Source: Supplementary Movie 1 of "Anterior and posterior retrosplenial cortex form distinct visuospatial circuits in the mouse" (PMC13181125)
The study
The authors combine calcium imaging in head-fixed mice with brain-wide input tracing to compare visual and position-related signals along the anterior-posterior axis of the retrosplenial cortex (RSC).

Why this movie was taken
It is the large-scale visual mapping step. Awake mice expressing the calcium sensor GCaMP6s in cortical excitatory neurons (Thy1 or CaMKII-tTA x TRE line; which one is not stated) were filmed by widefield single-photon imaging through a cranial window over the left hemisphere. Top panel: the stimulus, a flickering black-and-white circular patch moving counterclockwise along an elliptical path on a screen by the right eye (120° x 80°); nasal, temporal, upper and lower are labelled. Bottom panel: dorsal cortex, grey level showing fluorescence change (ΔF/F0, min-max filtered; brighter is more); anterior, posterior and RSC are labelled. Dark branching lines are probably blood vessels. Acquired at 10 frames per second; movie playback timing, any trial averaging and scale are not given.

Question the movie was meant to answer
Where on the dorsal cortex, including RSC, does fluorescence change as the patch moves through the visual field?

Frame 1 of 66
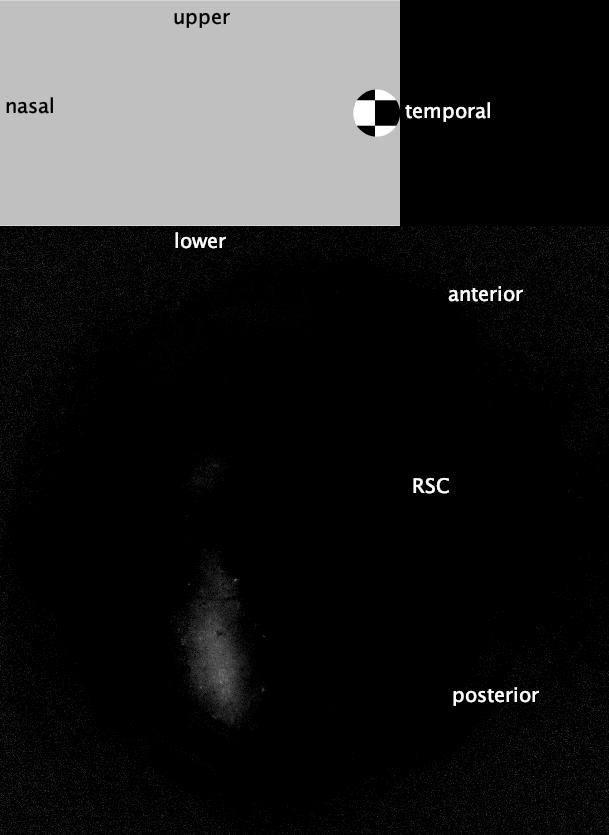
The system is the mouse's crossed visual pathway. The right eye's retinal ganglion cells drive the left thalamus, which excites left primary visual cortex (V1), and V1 passes signals to higher visual areas and, directly and indirectly, to retrosplenial cortex (RSC) near the midline. In other mouse studies, neighbouring V1 neurons represent neighbouring points in space: temporal positions lie more medially and nasal ones laterally, upper positions posteriorly and lower ones anteriorly. Spiking excitatory neurons admit calcium, which brightens GCaMP6s. Widefield imaging pools many cell bodies and processes, and the sensor's slow decay outlasts spiking. The circling patch will test whether active cortex shifts with stimulus position, and whether RSC does so too.

At this moment posterolateral cortex is modestly active while the patch sits at the temporal edge, near mid-height. An elongated dim domain, probably in V1, brightens toward its posterior end, and a fainter separate spot lies anterior to it, possibly a higher visual area. Labelled RSC shows no signal above the display floor, though the filtering means this does not prove silence. The dim domain could be an early response to the patch, calcium left from an earlier position, or ongoing activity; one frame cannot separate these.

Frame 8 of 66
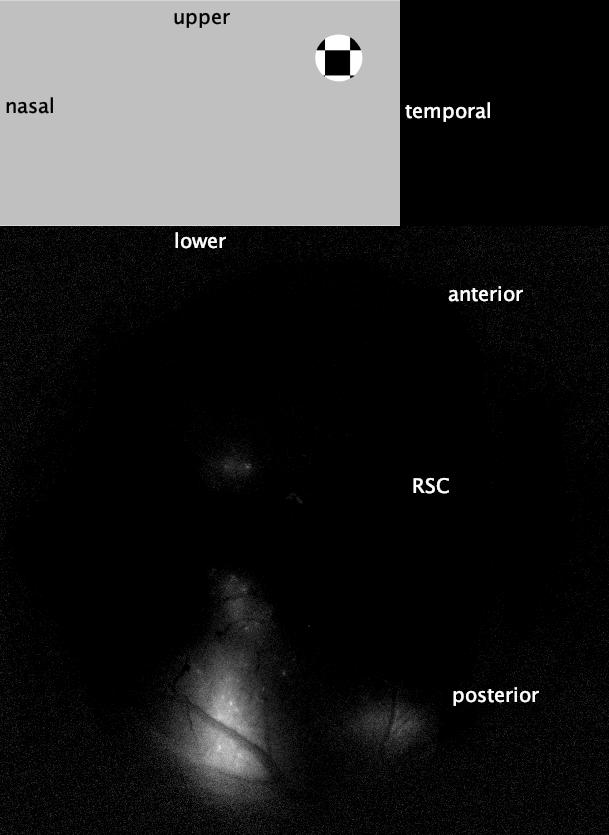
Excitatory neurons in posterior visual cortex are being recruited as the patch climbs the temporal field and starts nasally. The probable V1 domain brightens and its peak extends posteriorly, as the known upper-field-to-posterior map predicts. This growth in step with the patch favours a stimulus-driven response, although ongoing activity is not excluded. The middle of the domain, lit at the start, loses most of its signal as the patch leaves those receptive fields and calcium clears. Its anterior end does the opposite: it brightens two- to threefold and shifts medially. Slow GCaMP6s decay cannot produce a rise, so this end is probably a separate higher visual area abutting V1. The dark stripe crossing the domain is probably a vessel blocking light, not a gap in activity.

A separate posteromedial domain emerges after V1 has begun extending and then strengthens. Its position near the midline suggests posterior RSC, perhaps driven by V1 or higher visual areas, but a medial visual area is possible. In other mice, visual maps do extend from medial visual areas into RSC [PMC5218535]. Its later appearance may reflect preference for upper positions or the display floor; synaptic relay alone should be much faster. Cortex at the RSC label remains below that floor, while the anterior, possible higher visual spot brightens and shifts medially.

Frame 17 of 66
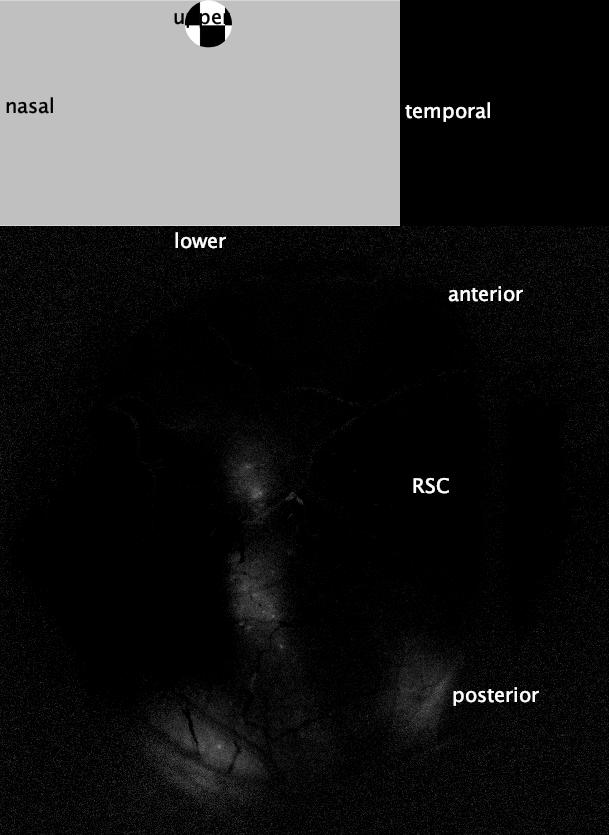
As the patch passes from the upper temporal field to the top centre, excitation leaves the V1 neurons that were most active and is redistributed among visual areas. Probable V1 fades strongly, and its remaining signal lies at the posterior edge, slightly more lateral, as a shift to upper, more nasal positions predicts. The fall probably reflects the patch leaving those receptive fields while calcium clears, and cells for the highest positions may lie near or beyond the window's edge.

The domain's anterior end keeps brightening modestly as posterior V1 dims, then fades late. This independent time course supports a separate medial higher visual area. The anterior spot likewise strengthens, shifts posteromedially, then weakens.

The posteromedial domain moves anteriorly and toward the midline, suggesting that different posterior RSC neurons, if this is RSC, are recruited with patch position. In other mice, visually responsive caudal RSC maps temporal positions laterally and nasal ones near the midline [PMC7438634], so a medial shift fits a patch moving nasally. Cortex at the RSC label stays dark; the thin bright vessel-like lines are probably blood-flow or motion effects.

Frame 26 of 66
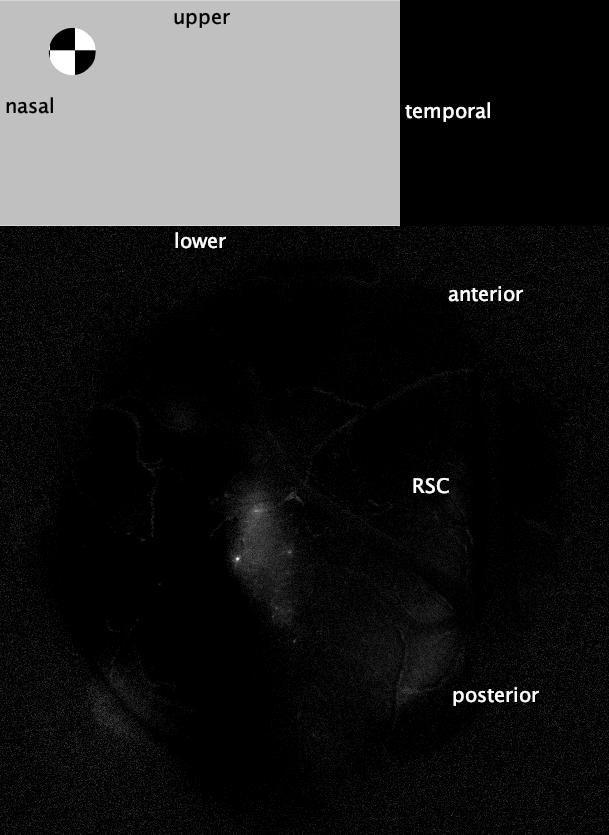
Activity keeps moving through the visual maps as the patch passes from top centre into the upper nasal field. Neurons at probable V1's posterior edge fall quiet, and a weak signal later emerges far laterally, near the window edge. That lateral step matches the known nasal-to-lateral map and strengthens the case for stimulus-driven V1 activity, although the window edge may hide part of the response.

The two putative higher visual domains converge: the anterior spot's signal moves posteriorly while the medial domain's moves anteriorly, until they form one continuous active zone. Opposite shifts for the same stimulus suggest mirror-image maps meeting at a shared border, although overlapping calcium signals could also blur two areas together.

The posteromedial domain dims but spreads anteriorly along the midline, with a faint second part beyond a vessel. If this is RSC, it is probably recruiting more anterior neurons as the patch moves nasally. Its weak extension reaches toward the RSC label, where cortex remains near the display floor.

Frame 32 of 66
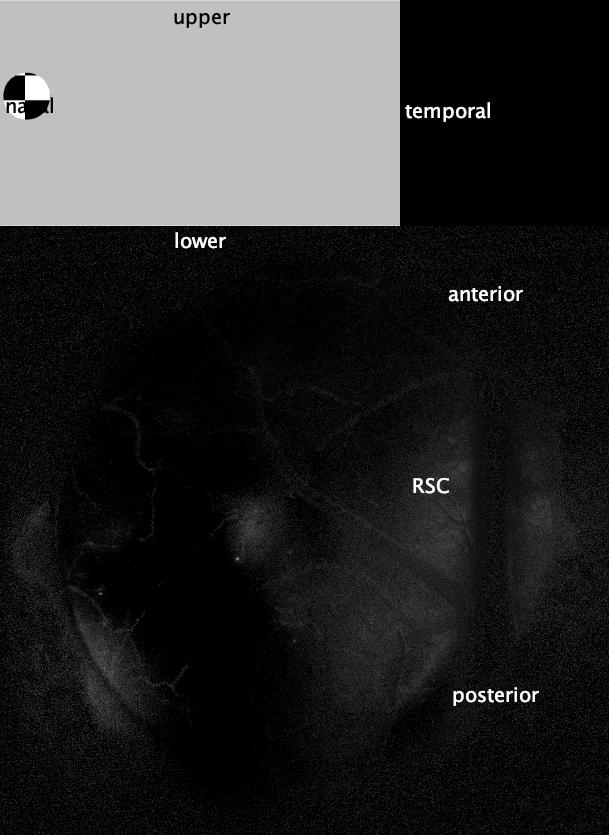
Cortex at the RSC label now becomes active as the patch reaches the nasal edge and descends toward mid-height. Signal rises gradually beside the midline, then spreads laterally and anteriorly, so the recruitment continues the earlier posterior-to-anterior progression. This could reflect RSC neurons preferring nasal positions, but medial cortex between RSC and the visual areas also brightens diffusely, and a matching strip rises across the midline, probably in right RSC. Such broad, bilateral activation could instead reflect arousal, movement or blood-volume change; the two RSCs are also linked through the callosum, and a nasal patch may enter the left eye's view.

Far lateral cortex, probably nasal V1, strengthens and extends anteriorly along the window edge, as the known map predicts for a descending nasal stimulus. The merged higher visual zone dims from its posterior end, leaving a weaker anterior focus, probably as the patch leaves those neurons' receptive fields and calcium clears. Central V1 stays below the display floor, so the rise is not uniform across cortex.

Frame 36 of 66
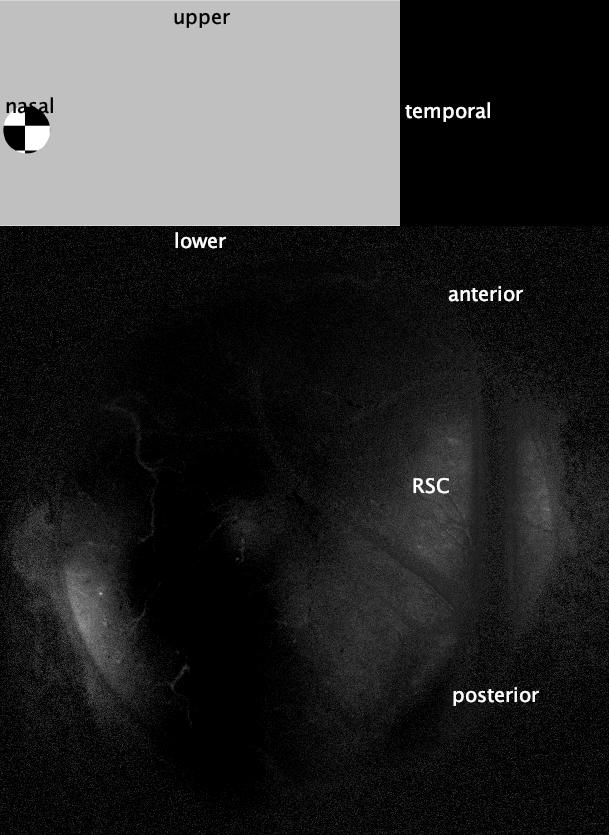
Excitatory neurons in far lateral visual cortex are strongly recruited as the patch descends the nasal edge through mid-height. Their signal climbs steadily and its peak shifts anteriorly while the most posterior part weakens, as V1's upper-to-lower map predicts; a rise in calcium without any map shift would not do this. In other mouse studies, V1 and the lateral visual area LM share a border representing nasal space, so LM may contribute here. Dimmer signal also grows just anterolaterally, possibly another lateral area.

The anterior higher visual focus keeps fading, to a little over half its strength at the previous step, probably as its drive ends and calcium clears.

RSC activity brightens modestly and concentrates beside the midline around and anterior to the label, while the posteromedial streak fades. It levels off by the end of this interval, with the patch at the nasal edge. This continued anterior shift makes a uniform arousal or blood-volume change a poorer sole explanation. However, the strip across the midline brightens in parallel, so bilateral drive, movement or arousal could still contribute, and nasal preference remains unproven.

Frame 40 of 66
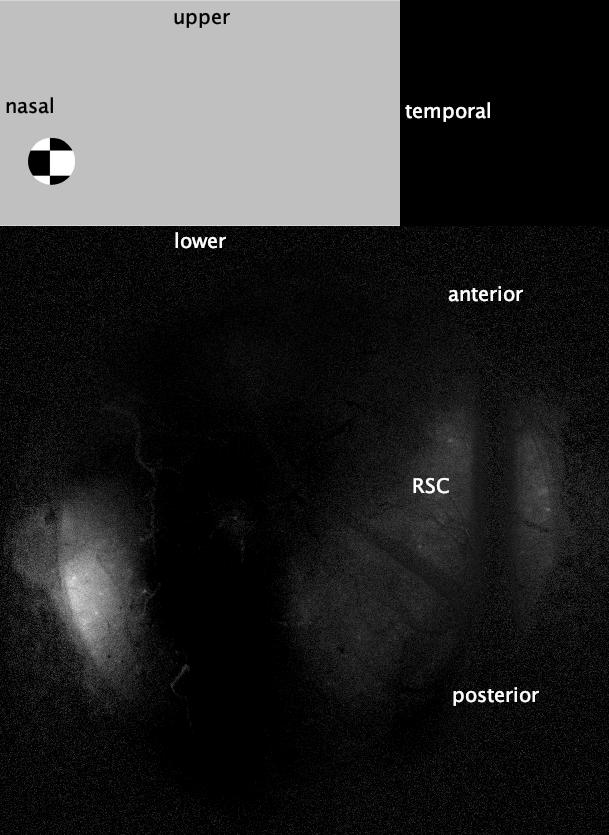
Excitatory neurons in far lateral visual cortex are driven harder as the patch moves into the lower nasal field and starts back temporally. Calcium signal rises steadily there and the bright zone widens medially, as expected if V1 neurons for slightly more temporal positions join in. Its peak barely moves now, so stronger firing or calcium build-up explains much of the gain, and scattered light from a brighter source could add to the widening. The dimmer cortex just anterior also brightens, either lower-field V1 or a neighbouring lateral area such as LM or AL.

RSC dims from the start of this interval, by about a third at the label but only about a fifth just anterior to it, so the remaining signal is strongest beside the midline anterior to the label. Medial cortex and the strip across the midline fade too. Because lateral visual cortex rises while these fall, one global change cannot explain both. The parallel fall of the two midline strips still fits shared bilateral input, movement or arousal as well as a nasal preference in RSC. The anterior higher visual focus is almost gone, and its faint remnant lies slightly more lateral than before.

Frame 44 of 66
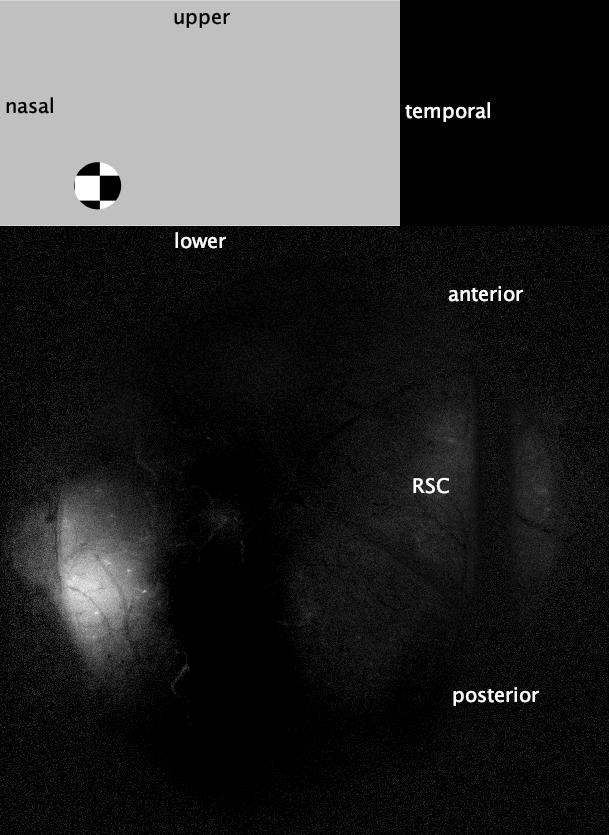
Activity in lateral visual cortex is now being handed to more medial neurons as the patch moves temporally along the lower nasal field. The active zone spreads steadily medially and its peak edges the same way, while cortex anterior to the peak also brightens. Both changes match V1's known map, in which more temporal positions lie medially and lower ones anteriorly. Posterolateral cortex dims and the edge nearest the window hardly changes, so the zone is growing on its medial and anterior sides only; scattered light alone, which would spread evenly, does not explain the widening. LM or another lateral area could still contribute. Most of V1 medial to the zone remains below the display floor, consistent with the patch not having reached its receptive fields.

The anteromedial higher visual focus, nearly extinguished a few frames ago, begins to brighten again slightly lateral to where it faded. This suggests that different neurons of the same area are being recruited as the patch moves through the lower field.

RSC keeps dimming gradually, to below half its peak at the label, and the strip across the midline and the intervening medial cortex fade with it. Loss of nasal drive followed by calcium clearance would produce this, but so would waning arousal or movement; the shared decline still cannot separate them.

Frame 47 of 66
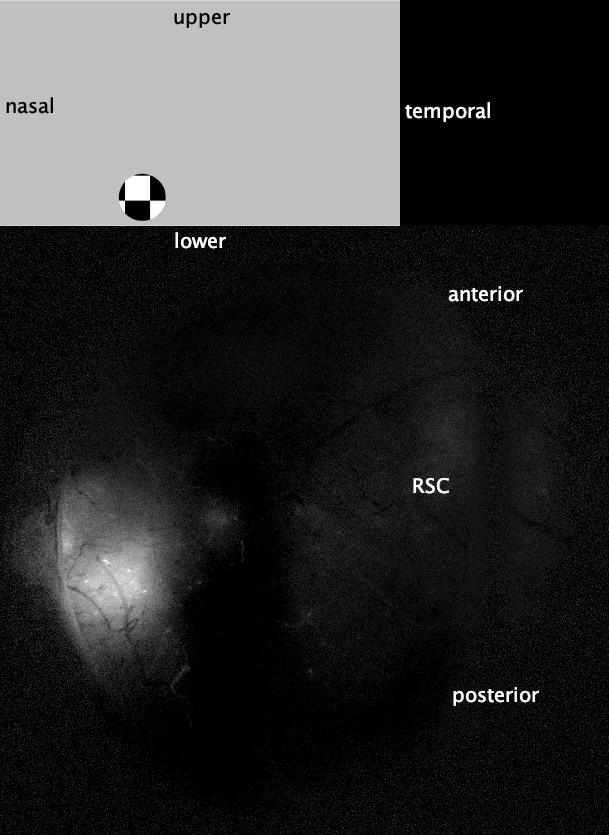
Excitation keeps travelling through probable V1 as the patch nears the bottom centre of the visual field. The calcium peak moves steadily medially and slightly anteriorly, while the posterolateral cortex that led earlier dims. This paired gain and loss indicates that neurons for more temporal, lower positions are taking over as nasal neurons lose drive and clear calcium. A smaller signal persists along the lateral window edge, anterior to the fading part, and now stands apart from the peak. It could be LM or another lateral area with its own map, although slow decay in V1 is possible.

Anteromedial to this zone, the isolated focus grows gradually, doubling in brightness. It lies just lateral to where the earlier anterior higher visual focus faded, and the dim signal shifted between the two places without a clear gap, so the same area is probably re-engaged by lower-field input, perhaps relayed from V1; a different higher area remains possible.

RSC and the strip across the midline keep fading, to about a third of their peak, while V1 stays strongly active. Strong visual drive in V1 therefore does not by itself keep RSC near its peak. The decline is still in progress, so RSC is not yet silent.

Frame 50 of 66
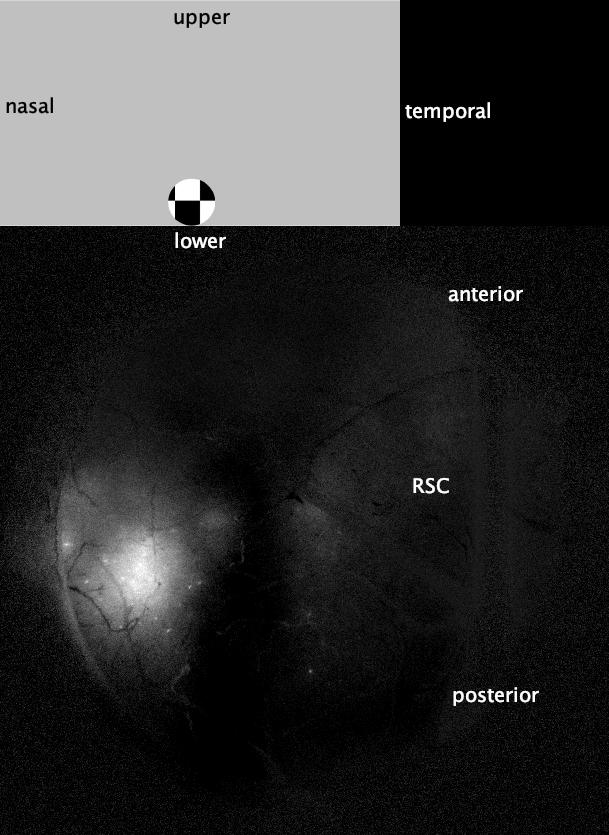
Lower-field V1 neurons are now strongly driven as the patch reaches the bottom centre. The calcium peak moves medially again, brightening and becoming more compact, while lateral and posterolateral cortex dims. Neurons for more temporal positions are therefore still taking over as nasal ones lose drive. The signal along the anterior lateral window edge also weakens but outlasts the posterolateral loss, so a separate lateral area or slow calcium decay both remain possible.

The anteromedial focus holds its place while the cortex between it and V1 brightens. Its fixed position supports a separate higher visual area, although a smaller map could shift too little to resolve. The cortex medial to V1 and this focus stays below the display floor. Its lateral side may be V1 awaiting more temporal positions, but part of it is the strip where the medial higher visual domains lit up for upper positions. Beyond it, a second faint focus grows gradually, well lateral to the RSC label. It may be a medial visual area receiving lower-field input; other mice have several maps here, AM and a further patch medial to it [PMC5218535].

Residual RSC signal beside the midline dims only slightly, to about a quarter of its peak, and no longer stands out much. Dorsal cortex far anterior to the visual areas meanwhile starts to brighten diffusely. Such broad signal may reflect arousal, movement, blood volume or scattered light rather than the patch.

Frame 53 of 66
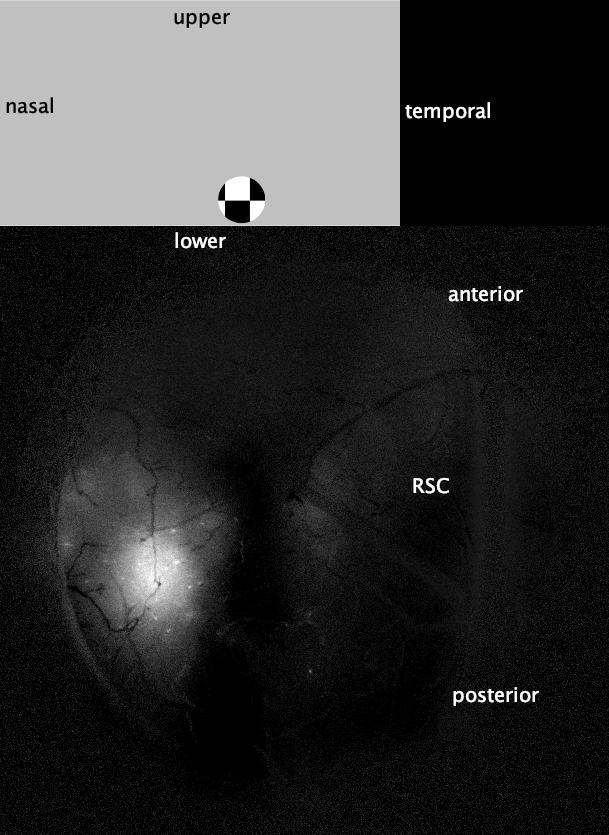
Excitation keeps passing through lower-field V1 as the patch moves from bottom centre into the lower temporal field. The calcium peak takes small, steady steps medially and stays strong, while the cortex lateral to it dims. Neurons for more temporal positions are therefore still taking over. The peak barely moves anteriorly now, as expected when the patch moves mostly sideways. The dark strip medial to this zone remains, but the active edge encroaches on it, so its lateral side probably belongs to V1; its medial side is where higher visual domains responded to upper positions.

The anteromedial focus keeps its place but stands out less as the V1 zone approaches. It may still be a separate higher area, although spreading V1 signal and scattered light now make that harder to judge. The medial focus beyond the dark strip persists with little change, suggesting sustained lower-field drive.

RSC fades toward the display floor even though cortex far anterior to the visual areas brightens diffusely, so the two are not following one shared change. Vessels over lateral cortex, which stood out brighter than their surroundings when the patch was nasal, now turn darker than them, including beyond the brightest zone. Part of this is brightening of the tissue around them; dilation after activity is possible too, and added blood absorption could exaggerate the local calcium decline.

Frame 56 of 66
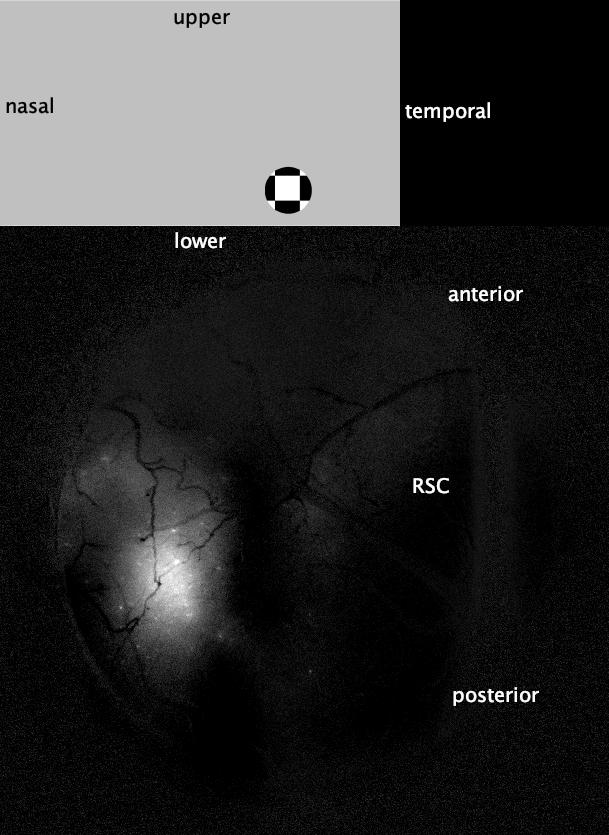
Lower-field V1 is still passing activity medially as the patch starts to rise through the lower temporal field. The calcium peak moves medially while posterolateral cortex darkens further. The zone's medial flank also reaches a little farther posteriorly, as V1's map predicts for a stimulus that is now higher and more temporal. The strip of cortex medial to V1 remains mostly dark.

An anterolateral patch near the window edge outlasts the cortex between it and posterolateral V1, which favours a separate area such as AL or RL over slow decay in V1 alone. The medial focus beyond the dark strip fades gradually, so its lower-field drive was not sustained. Its neurons may be losing input, or local blood absorption may be hiding part of their signal.

Vessels darken more widely, now in absolute terms as well as against the surrounding tissue, including anterior and medial ones far from the V1 peak. Local activity alone is therefore unlikely to explain this; broader dilation linked to arousal or movement is possible. In mice expressing activity-independent GFP, blood absorption alone can change cortical fluorescence as much as activity sensors do [PMC12119086], so weak declines here need caution. The diffuse anterior signal stops rising, and RSC falls almost to the display floor.

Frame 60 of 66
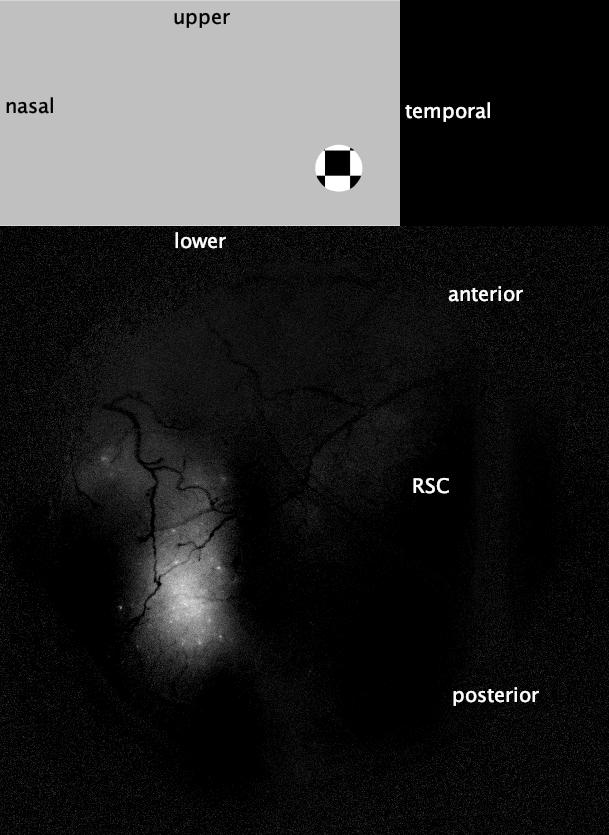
Excitation in V1 now moves posteriorly as well as medially as the patch climbs the lower temporal field. The calcium peak shifts gradually in both directions and dims modestly, while lateral and posterolateral cortex falls to the display floor. This matches V1's map for a stimulus becoming higher and more temporal: neurons representing lower, more nasal positions lose drive and clear calcium. Surround suppression or blood absorption could deepen the lateral loss.

The zone's medial edge advances clearly only at its posterior end; farther anteriorly it stays almost fixed despite the patch's temporal movement. The fixed stretch is therefore probably V1's medial border, with the dark strip beyond it belonging to higher visual areas that responded to upper positions earlier in the cycle. Suppression or masking by blood absorption remains possible.

The anterolateral patch dims but stands apart from V1, still favouring a separate visual area. The medial focus beyond the dark strip nearly disappears. Vessels stay dark well beyond V1, the diffuse anterior signal starts to wane, and RSC shows no renewed activity.

